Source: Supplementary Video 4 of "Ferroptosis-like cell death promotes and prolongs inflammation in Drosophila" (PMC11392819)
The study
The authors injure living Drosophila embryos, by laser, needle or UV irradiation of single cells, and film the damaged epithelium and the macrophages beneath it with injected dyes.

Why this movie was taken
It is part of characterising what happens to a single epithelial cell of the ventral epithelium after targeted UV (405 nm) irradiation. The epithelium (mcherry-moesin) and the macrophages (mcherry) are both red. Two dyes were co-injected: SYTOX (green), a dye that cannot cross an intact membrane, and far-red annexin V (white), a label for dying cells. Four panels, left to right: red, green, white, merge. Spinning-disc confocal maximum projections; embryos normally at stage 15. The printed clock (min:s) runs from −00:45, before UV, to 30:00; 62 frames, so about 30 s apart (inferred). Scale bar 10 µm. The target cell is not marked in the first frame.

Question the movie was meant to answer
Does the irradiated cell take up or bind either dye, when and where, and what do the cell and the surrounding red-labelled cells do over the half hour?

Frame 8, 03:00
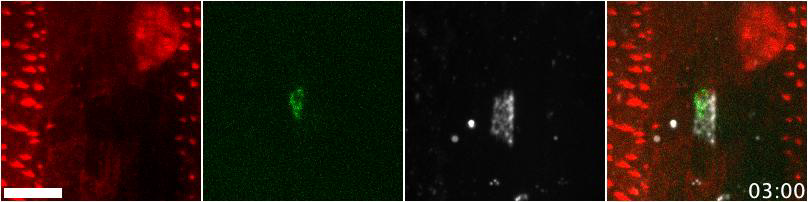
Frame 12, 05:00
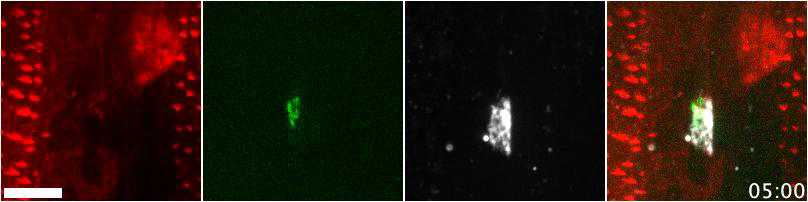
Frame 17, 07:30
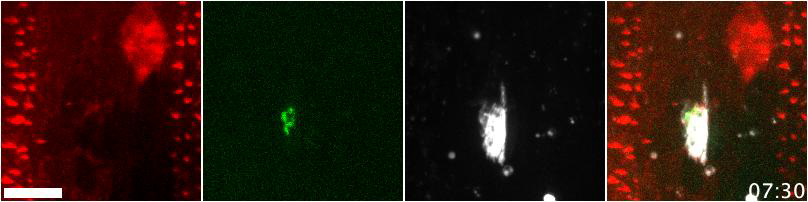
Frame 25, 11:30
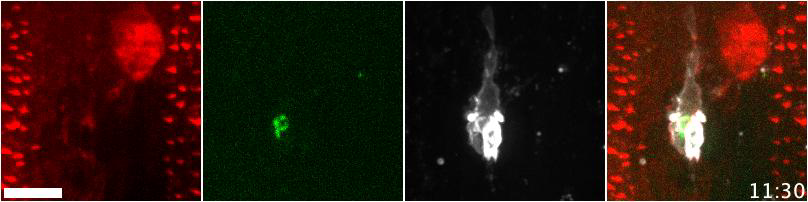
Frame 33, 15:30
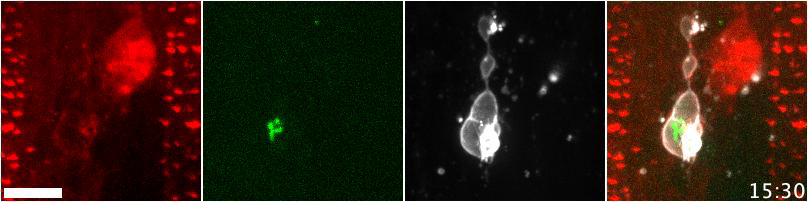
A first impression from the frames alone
Dye-positive for about six minutes at constant shape, then ballooning begins. Seen: SYTOX labels the nucleus and annexin V fills the cell by 02:30-03:00, yet the cell keeps its straight-sided outline until about 08:30-09:00. Smooth hollow sacs then inflate and round over the next 10 min. Established: osmotic swelling normally precedes or accompanies rupture, and a membrane leaky to proteins should not hold an osmotic gradient. Inference: the order looks inverted. Either the hole reseals or membrane patches vesiculate into sealed sacs, the delay reflects slow failure of the cortex and junctions holding the corpse flat, or early annexin V was external and true rupture came later. Each predicts different permeability after 09:00.

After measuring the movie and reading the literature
Dyes label the flat cell before sacs show
In one UV-killed fly skin cell two death dyes appear within about two and a half minutes while rounded sacs show only several minutes later, probably because the dyes sit above the skin and reach the cell's top first while the swelling happens underneath as the cell is pushed out.

What could not be tested comes first: there is no z-stack of this cell, no outline before labelling, and no second dye or cytosolic marker. One comparison went against a general lag: Video 7's cell rounds while it labels, circularity 0.48 to 0.85 between 01:40 and 06:20. A flat phase is seen in 2 of 3 UV-killed cells, and only one of these carries SYTOX.

In that cell the sequence is partly as described. Nuclear SYTOX rises steeply between 02:00 and 03:00, annexin appears at 01:30, and the bright strip stays about 8.5-10 by 4.2-4.5 µm to 07:00, creeping in area from 25 to 33 µm2. But dim annexin passes the strip's edge from about 03:30-04:30, and a curved edge is visible by 07:00. The lag is about 5-6 min and graded, with onset before 08:30. The strip is not the whole cell outline if the sheath that lights up 13-15 µm beyond it belongs to the same cell.

The claimed inversion, leak before swelling, does not follow. The dyes lie between vitelline membrane and epithelium, so the top of the cell should label first. In Video 2 the label begins as a thin layer, deepens, and a bulge leaves its underside from about 08:00 while the projected area hardly changes. The authors plot mean apical area rising from about 100 to 140 within two minutes, then falling as circularity climbs; some early swelling therefore accompanies dye entry on average. I could not confirm that expansion in Video 2, whose early area is near noise.

Nor is a membrane leaky to proteins shown. SYTOX is small, annexin can bind outside, and the later sac has a bright rim and dim centre (projection). In the osmoprotectant figure, the PEG1450 example is dye-positive but not ballooned at 15 min, while PEG3350 blocks dyes, swelling and extrusion. That suits small lesions and osmotic swelling, as in cultured ferroptotic cells, though there rounding comes before dye, and an organoid bleb does too. Macrophages are not required for the balloon.

The mechanism stays inferred. Junction and cortex restraint may set part of the delay, and whether the sacs are sealed is untested.

The source paper shows the sequence in Fig. 4a, Fig. 2h and ED Figs 1 and 2e, without naming the lag. What is left is its size in two cells and its absence in a third. Verdict: a real sequence, mis-timed and over-read; low interest.

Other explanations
Probabilities are for the main cause, summing to 100 with the best explanation.
1. Cortex and junctions hold the corpse flat, then fail (12% as main cause; likely contributor). For: straight edges to about 07:00; strip later contracts to a tethered clump; balloon forms without macrophages (Fig. 4a). Against: no reporter; moesin signal is bleached; Video 7 rounds at once. Untested.
2. Early annexin external, true rupture causes the later change (7%). For: surface-like label. Against: nuclear SYTOX is flat at 08:30-09:00 (81.9, 76.8); no cytosolic marker. The sac wrinkles and dims at about 26:30 (191 to 156), perhaps a later rupture or macrophage handling.
3. Resealing or vesiculation into sealed sacs (6%). For: satellite beads are smooth spheres; nuclear SYTOX plateaus. Against: saturation of DNA also gives a plateau; the main body keeps nucleus and patch, and septa vanish into one sphere. Permeability after 09:00 untested.
4. Display saturation or another unlisted cause (5%). The sacs are real and absent earlier, but saturation from 06:00 hides detail.
Separate question: the upper beaded chain may be a neighbour or other process (about 20%); it has no SYTOX nucleus.

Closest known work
Nearest: PMC11392819 (source, opened): same system and probably the same cell in ED Fig. 3b; early labelling, apical expansion, then extrusion with rounding. Left as new: only the lag's size (5-6 min here, about 7 in Video 2, none in Video 7).
PMC8167089 (passages opened): ferroptosis in cultured cells, nm pores, osmoprotectant delay; rounding before PI and bursting. Same osmotic logic; the order of rounding and dye differs.
PMC10987646 (passages opened): swelling, then NINJ1 lesions first admitting only small molecules, then rupture. Explains ballooned dye-positive cells; gives no precedent for dye first.
PMC12500960 (passages opened): annexin binding and nano-sized gaps in cancer cells; no epithelium or extrusion.
PMC10657445 (search listing only): NINJ1 activated by swelling.

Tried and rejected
Outline before 01:30: not measurable (no label; red bleached). Leak test from sac centre (100 falling to about 65, rim near 190-210): no filling seen, but projection and saturation make it weak. Whole labelled area was contaminated by drifting particles, so zone medians were used. Video 2 area before 02:20 rejected as near noise. Video 7 shape after 09:00 rejected: circularity drops from 0.83 to 0.41 when a bright clump captures the relative threshold; its 3D depth (25 to 31 px) shows no separate late bulge. Searches for dye-first ballooning found nothing closer. The first submission overstated the best explanation (80%, with rival odds that did not sum); now 70%.

